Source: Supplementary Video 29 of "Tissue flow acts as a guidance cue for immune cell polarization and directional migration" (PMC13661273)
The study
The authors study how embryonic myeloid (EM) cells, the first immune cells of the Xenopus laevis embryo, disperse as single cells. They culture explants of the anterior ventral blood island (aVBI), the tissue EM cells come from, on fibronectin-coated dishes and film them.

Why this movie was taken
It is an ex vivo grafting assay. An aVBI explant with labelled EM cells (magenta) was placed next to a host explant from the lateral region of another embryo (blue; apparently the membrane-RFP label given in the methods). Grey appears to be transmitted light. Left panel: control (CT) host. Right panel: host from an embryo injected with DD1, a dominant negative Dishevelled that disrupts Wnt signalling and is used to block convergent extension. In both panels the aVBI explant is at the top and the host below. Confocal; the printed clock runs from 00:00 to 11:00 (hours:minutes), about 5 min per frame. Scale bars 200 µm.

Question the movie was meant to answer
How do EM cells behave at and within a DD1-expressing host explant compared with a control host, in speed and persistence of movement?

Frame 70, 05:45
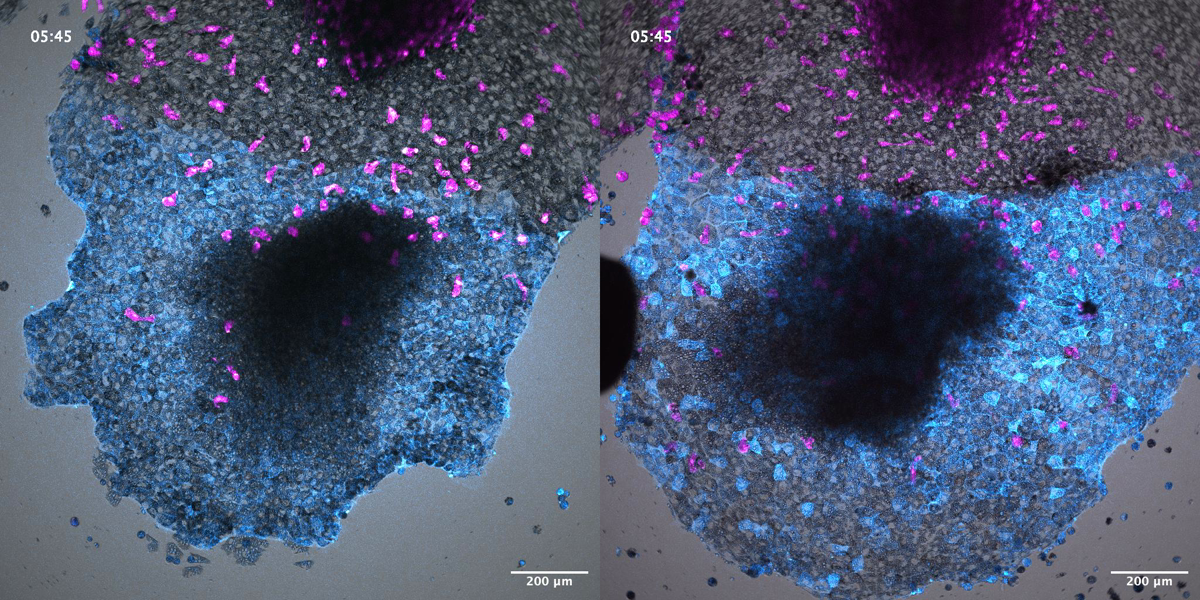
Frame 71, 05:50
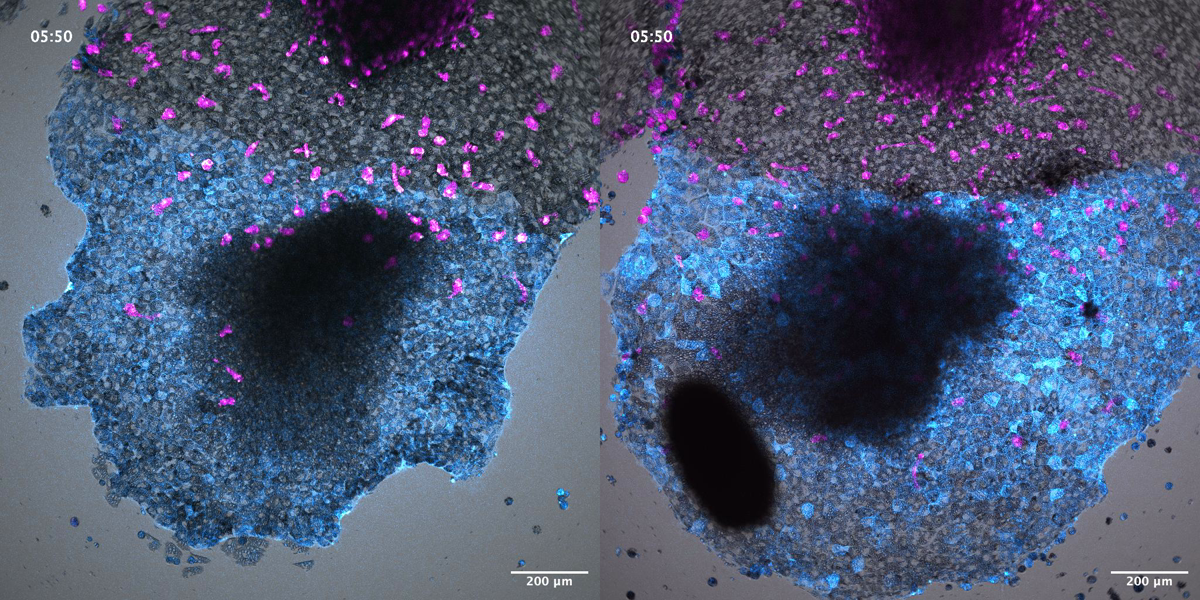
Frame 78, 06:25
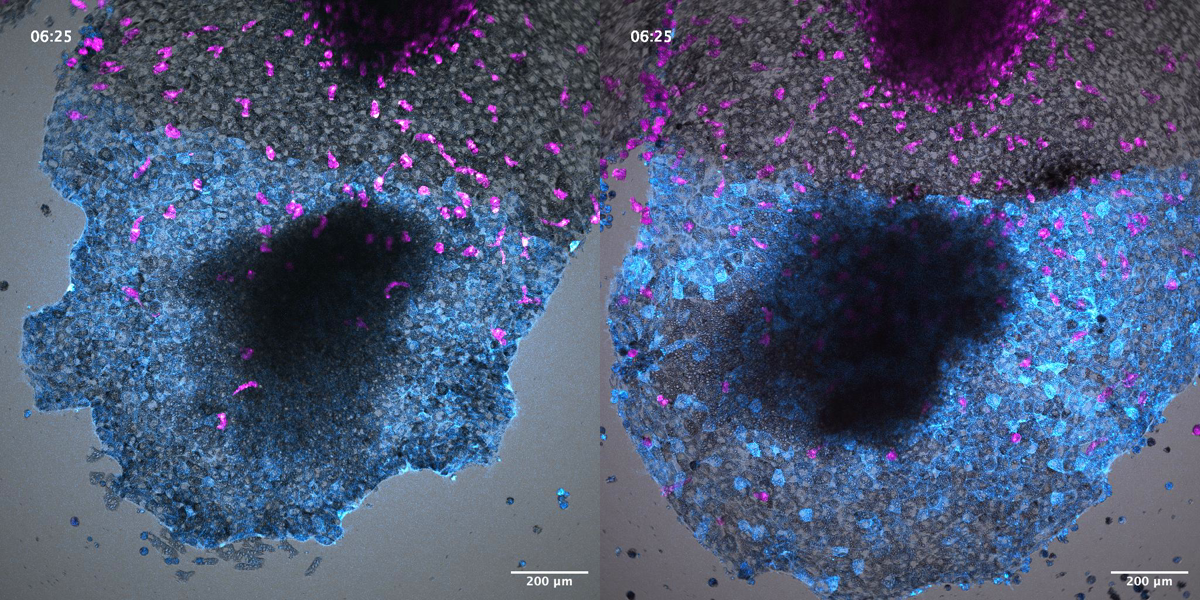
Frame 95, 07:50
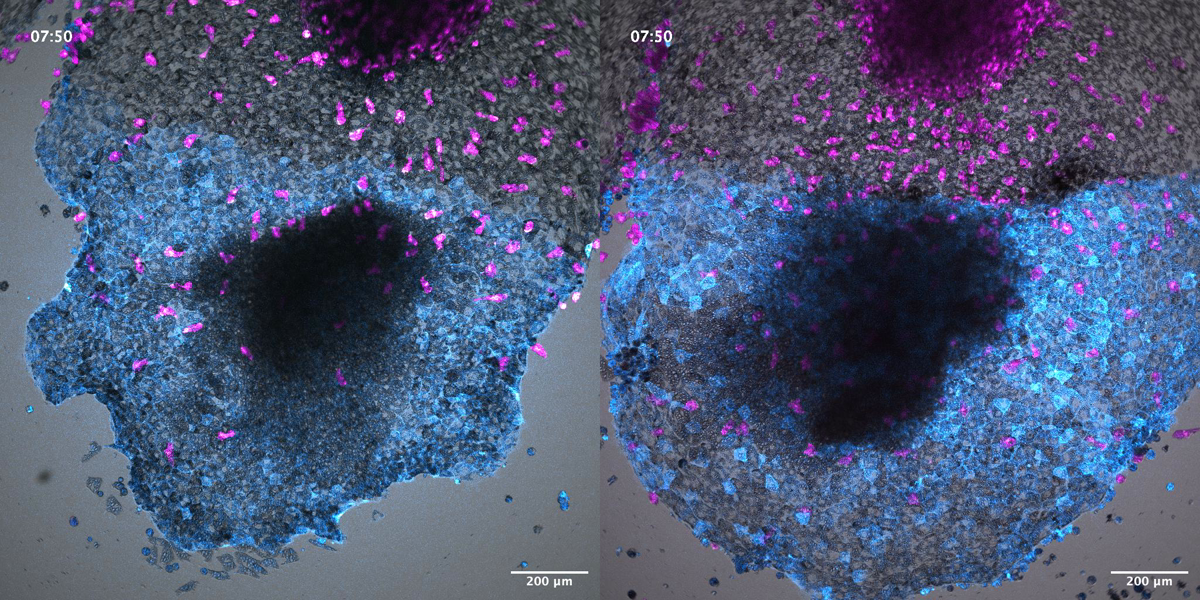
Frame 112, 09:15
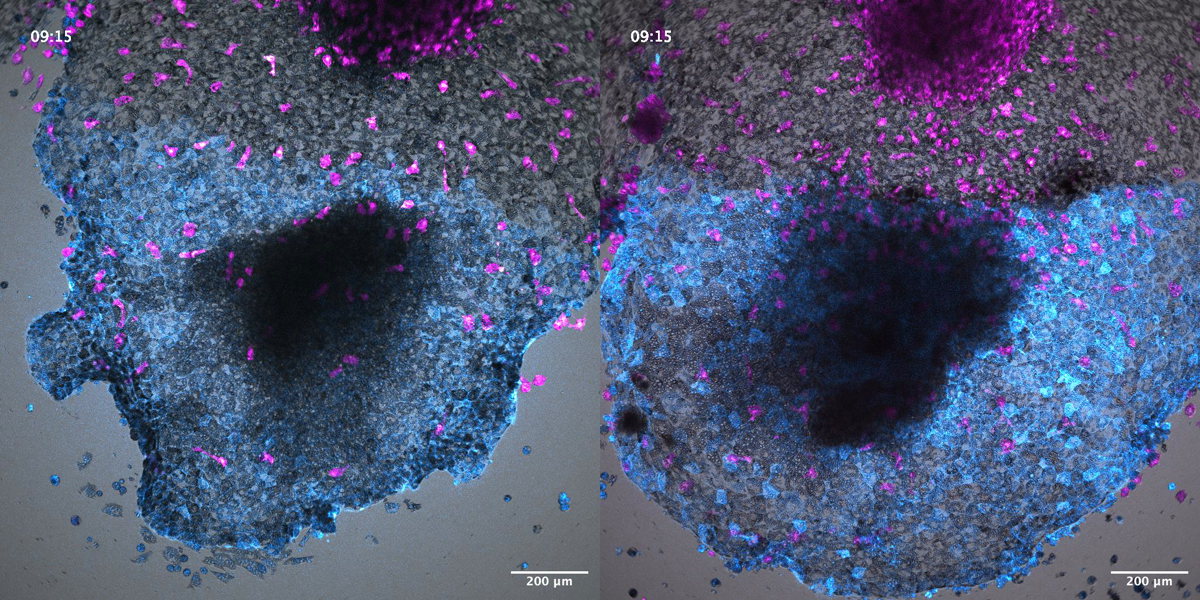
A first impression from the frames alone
An EM cell sits at the centre of a growing rosette of dark round bodies while host cells are pulled into spokes around it. Seen: an EM cell holds at one margin spot from about 05:55 to 07:10. Dark round bodies surround it, reaching roughly a dozen or more, and host cells elongate radially toward the spot. The EM label is no longer evident there by about 07:30-07:50, and by 08:45 the rosette has become a compact dark mass. Established: embryonic macrophages engulf dying cells, and epithelia contract radially around extrusion sites. Inference: the EM cell may trigger, or be held by, host cells extruding or contracting around shed cells. Shed dark cells were already stuck to this margin from about 00:15, so the sheet may simply be drawing them in. The order of EM arrival and tissue contraction is the useful test.

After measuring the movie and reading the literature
Immune cell caught in a cell-expelling rosette
In one cultured frog-embryo sheet carrying a Wnt-blocking protein, host cells drew in like spokes at two spots where an immune cell had stopped and a clump of dark cells then came off; at one of the two the immune cell's dye vanished within five minutes, but a similar pull-in at the same edge earlier had no labelled immune cell in view, so the immune cell is not shown to be the cause.

The deciding tests were not available: no death or contractility reporter, no z-stack, no EM-free host. Everything rests on one DD1 explant with three events.

The rosette is real. An EM cell crosses the DD1 host and stops at the free margin at 04:40 beside a dark round body. Debris then hides the spot for an hour, so the cell's identity and the start of contraction are lost. From 05:50 to 07:15 an EM cell is held there while host cells lengthen toward it and flow inward at about 0.6 µm/min. Dark patches become separate round bodies, many with host-label rims.

Two details of the first reading change. The EM label is lost between 07:15 and 07:20, in one frame, with magenta elsewhere unchanged, and a reddish-brown body remains for about an hour. Rupture of the cell is the likeliest reading, but leaving the focal plane is not excluded. The compact mass at 08:45 is the clump coming off the sheet.

A second focus lies in the host interior. An EM cell rounds up beside a dark patch at about 03:45-03:55; inward flow and spokes follow within about 25 minutes; other EM cells join; a dark clump leaves by 06:45. Here the EM cell clearly precedes the contraction, in 1 of 2 foci. Against a causal role, 1 of 3 pull-ins, at the margin at 01:50-03:10, had no labelled EM cell, and flow at site 1 was inward before the EM cell arrived and after its label was lost. That early event involved mostly loose cells, so it is an imperfect control.

The measurements are modest. None of the flow values passes the 1st percentile of random sites, site 2's flow reversed before its clump left, and an automated scan missed site 2.

The best account, at about even odds, is group shedding of host cells with phagocytes stopping there and sometimes trapped. Injury by the debris is a serious rival for the margin site. No focus was seen in the one control host, which says nothing firm about DD1. Sparse views of four other movies showed none.

The paper uses this assay for speed and persistence only. Its Fig. 6f image was not available, its Discussion was not fully read, and no outside paper was opened. Extrusion and phagocyte visits to dying cells are established knowledge, so this is a new case of a known kind; the abrupt loss of one EM cell is the least ordinary part.

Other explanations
1) The EM cell triggers or promotes contraction (about 0.1). Order could be read cleanly in only 1 of 2 EM foci: at site 2 the EM cell stopped at 46-48, flow was -0.08 at 48 and -0.44 at 51. At site 1 the key window is hidden by debris and inward flow was present earlier without the EM cell. Against: 1 of 3 pull-ins had no labelled EM cell. 2) Debris wounding the margin (about 0.2): a large object lay on site 1 in frames 59-70, just before spokes; does not explain site 2. 3) Sheet gathering loose shed cells already at its edge (about 0.15): fits frames 4-37 and part of site 1; against, dark patches emerge within the sheet at 75-96 and site 2 is away from the edge. 4) Dark bodies merely floating above (about 0.05): against, they are in focus with host rims at 91-100. EM label loss (1 cell): membrane rupture or lysis about 0.55; moved out of plane or covered about 0.4, since there is no z-stack; bleaching under 0.05 (panel magenta unchanged).

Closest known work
Nearest paper OPENED: PMC13661273 only (the source): same cells and movie; contraction of ectoderm steers EM protrusions; it does not, in the parts read, describe EM cells halting at sites of host-cell shedding. What is left as new against it: 2 EM-centred pull-ins in one explant and one abrupt EM label loss. NOT OPENED (search title and abstract opening only, so leads): PMC10108703, Drosophila EGFR mutants, cascades of extrusion, dying cells normally engulfed by macrophages, no macrophage at the centre stated; PMC5665469, zebrafish epithelium, actomyosin-ring extrusion of damaged cells, no immune cell; PMC10482390, Xenopus multiciliated-cell extrusion, single cells; PMC6516643, Drosophila macrophages perturbed by apoptotic cells, no tissue contraction; PMC11378474, live-cell extrusion under compression.

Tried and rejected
Divergence scan of both hosts: dominated by debris and image borders; found the frame-38 pull-in but missed site 2, so its silence in the control is not evidence. Dwell tracking: 35 control and 94 DD1 host tracks of at least 8 frames, with dwells up to 21 and 53 frames away from the rosettes; these tracks were not inspected one by one, and tracking did not report the site 1 dwell among its longest, so I no longer claim that many pausing EM cells cause no rosette beyond what sampled frames show. Bleaching or display scaling for the label loss: rejected. Splicing: no sign; large frame differences at 58-60 and 69-72 are debris. Failed runs 13 and 14 are unused. No calls remain to open an outside paper or another movie.

